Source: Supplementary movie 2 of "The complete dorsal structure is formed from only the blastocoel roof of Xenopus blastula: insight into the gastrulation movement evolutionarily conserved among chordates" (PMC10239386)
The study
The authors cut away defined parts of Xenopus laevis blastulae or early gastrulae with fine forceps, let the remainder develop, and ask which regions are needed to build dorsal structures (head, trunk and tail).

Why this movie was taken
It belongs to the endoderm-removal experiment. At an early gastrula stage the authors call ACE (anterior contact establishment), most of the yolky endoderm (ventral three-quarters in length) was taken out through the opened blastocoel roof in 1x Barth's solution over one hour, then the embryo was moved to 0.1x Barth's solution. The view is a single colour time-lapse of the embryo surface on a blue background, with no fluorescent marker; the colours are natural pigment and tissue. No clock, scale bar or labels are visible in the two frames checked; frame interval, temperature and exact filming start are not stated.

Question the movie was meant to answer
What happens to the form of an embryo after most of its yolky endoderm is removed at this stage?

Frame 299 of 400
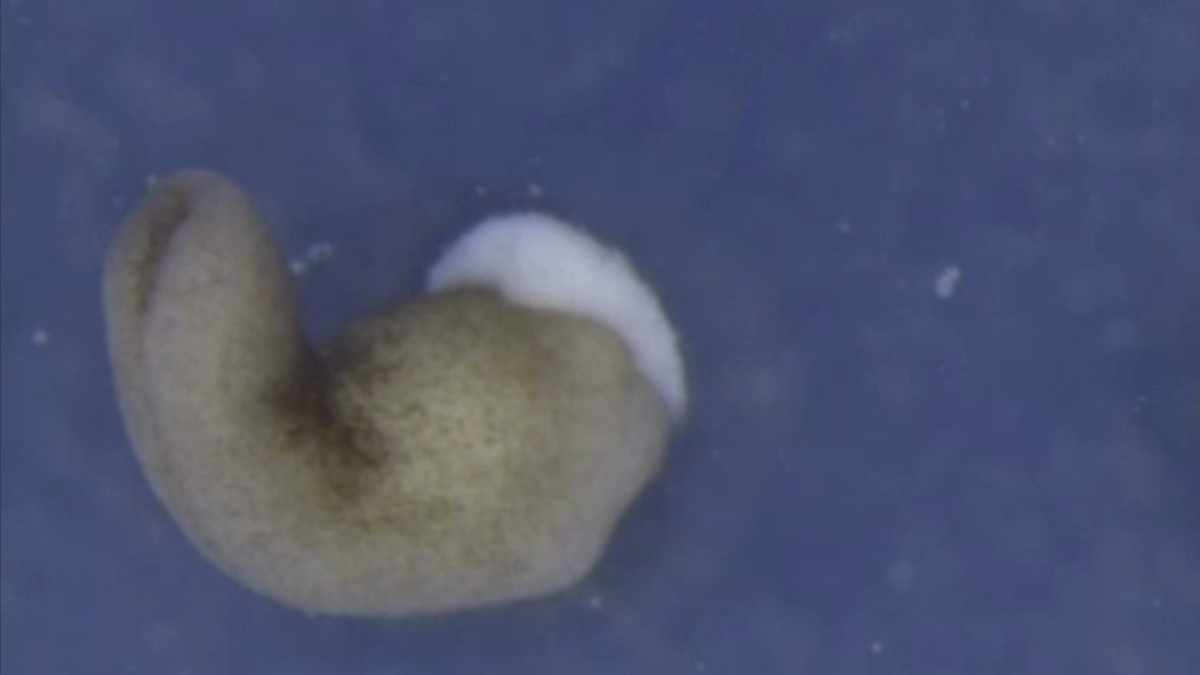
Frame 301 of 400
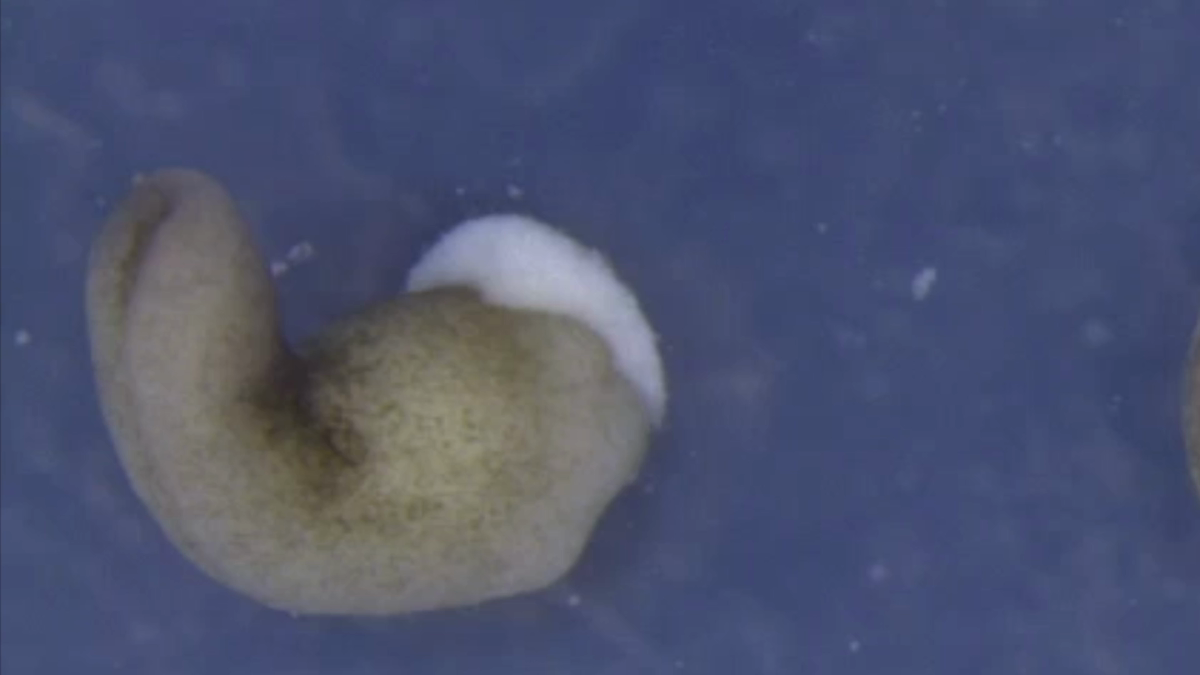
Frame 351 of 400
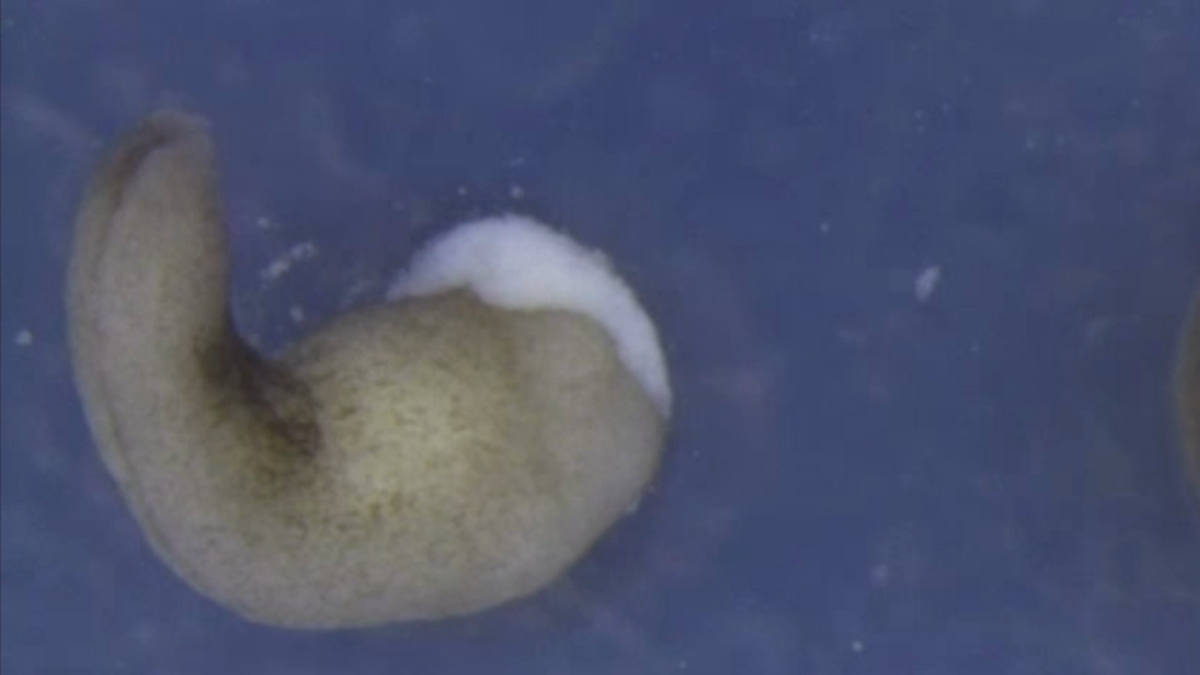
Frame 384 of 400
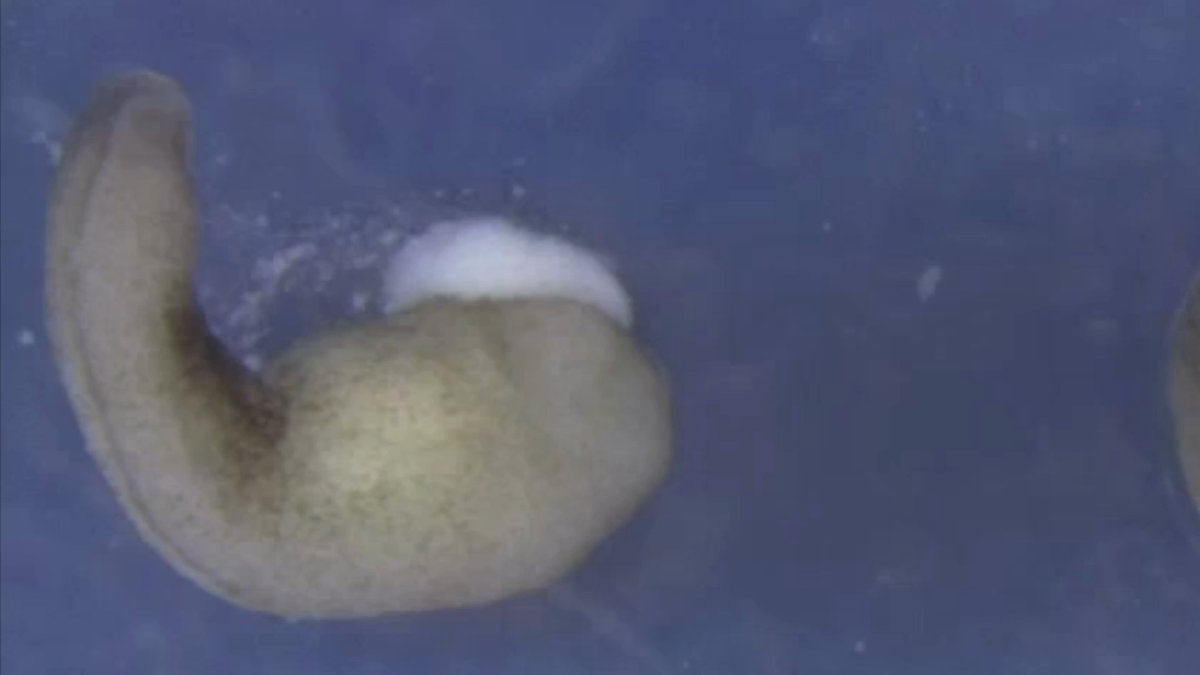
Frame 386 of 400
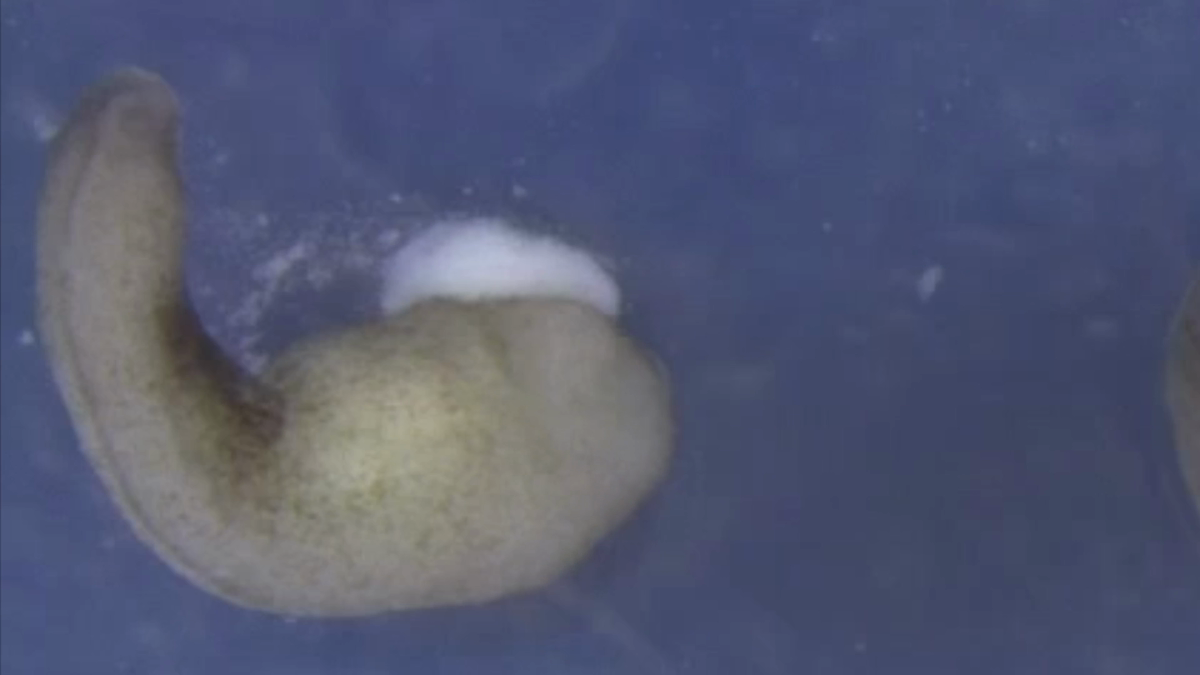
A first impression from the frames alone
A smooth, sparsely pigmented territory with a sharp border forms at the presumed anterior end. Seen: from about frame 296-308 the end of the far lobe is a smooth, paler zone set off from speckled ectoderm by a line or shallow groove. The line runs from the stepped edge of the whitish mass into the body. It persists through the roll, and the zone is rounded and prominent by 384-399. Known: the early head is marked by bulges and grooves of the brain, eye and branchial region. Inference: this could be a reduced or poorly moulded head territory, which matters because the study asks whether head forms. It could equally be a wound-edge fold or skin stretched over remaining deep cells. The notes call this end simply blunt.

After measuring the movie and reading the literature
Operated frog embryo shows ordinary head bulges
In the one filmed frog embryo that had lost most of its yolky endoderm, the smooth pale end is probably just its head, with the bulges and groove usual at the tailbud stage; the paper already says such embryos have a complete head, but no marker was tested on this embryo and no eye or cement gland can be seen in it.

The deciding tests, head markers or sections of this very embryo, cannot be run on a movie. What follows rests on surface form in 1 of 1 endoderm-removed embryo filmed.

This embryo lost most of its yolky endoderm at the start of gastrulation. The pigmented ring seen first is its blastopore; that side grows into the long arm, the tail, so the blunt opposite lobe should be the head. Is its smooth zone a head or a scar?

A bulging, grey-pink zone with a border is present. It is visible by frame 290, before the image jump at 301, and survives the late roll. Along fixed rows there is no trough at frame 250, a step at 300-345, and a trough 4 to 5 lightness units deep at 390-399, with yellowness dropping from about 8 to about 0; nearer the white mass the trough is only 2 to 3. Two corrections: the smooth surface is not new at 296, since its texture was already 0.4 to 0.5 of the flank's at frames 205-240, and the border is soft until it becomes a groove. What forms late is relief.

The zone is subdivided into a small bulge under the white mass and a larger one. The one unoperated Xenopus embryo filmed has pale head bulges, a groove, then yolky flank, and the normal table uses such bulges as stage 21-26 landmarks. Other neurulae from this operation express forebrain and eye-field genes anteriorly. So an ordinary tailbud head surface is the best reading, at about 80 percent. Which bulge is eye or gill, and why the skin is pale, is untested.

Evidence against: the control head is only slightly smoother than its flank, and rougher by frame 260, so smoothness does not identify a head. No cement gland or eye pigment is seen in the zone, though either may be hidden. A wound fold is possible, because the band starts at the white mass, but the zone covers the whole tip and stays when the mass shifts.

The paper cites this movie for a complete head without describing the bulges. 'Reduced' is undecided: the published operated embryo has no obvious pigmented eye while its control does, and its rx2a panel shows a small median patch, yet pax6 is present and the related explant in Fig. 5c has a good eye. Each is a single pictured embryo. The only new element is when head relief appears, in frames, in one embryo: ordinary.

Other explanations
1. Wound-edge fold or healing lip beside the white mass: about 0.1. For: the band starts at the white mass. Against: the zone covers the whole tip, is subdivided, was smooth before the groove, and stays when the mass shifts by 384. Sections would decide; not possible here.
2. Epidermis stretched over residual deep endoderm: about 0.07. For: the smoothness is not matched in the control. Against: the yolk-yellow colour lies in the flank and stops at the border (b* about 8 to 0 at 399).
3. Imaging artefact (light, focus, compression, roll): about 0.03. Against: the band precedes the 301 jump and persists through later ones. For: the roll improves its late visibility.
Separate question: whether the head is reduced. Cannot tell.

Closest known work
Nearest: PMC10239386 (opened): same operation and same movie, states a complete head; lacks only a description of the surface relief over time.
PMC9445888 (opened in passages): normal Xenopus table; pharyngeal and optic bulges as landmarks in unoperated embryos.
PMC4402005 (opened in passages): blastocoel-roof removal at the same gastrula stage leaves complete heads (17/20 in X. laevis), with cement gland in anurans; different tissue removed.
PMC5560046 (opened in passages): drawings of head stages; returned passages did not describe grooves.
Sakai 1996, cited by the source: not opened.
Left as new: only the descriptive timing of head relief in 1 embryo, without a time scale.

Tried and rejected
Automatic groove-depth search: responded to other shading, rejected. Darkness percentile for cement gland or eye: control box (L about 21) contaminated by shadow, so only supportive. Steepest colour slope per frame: unstable, rejected. Speckle as a head signature: not reproduced strongly in the control, so not used as evidence for a head. Dating by eye pigment in movie 1: frame intervals unstated, so no time alignment claimed. Other searches gave no paper on the surface form of endoderm-removed heads.

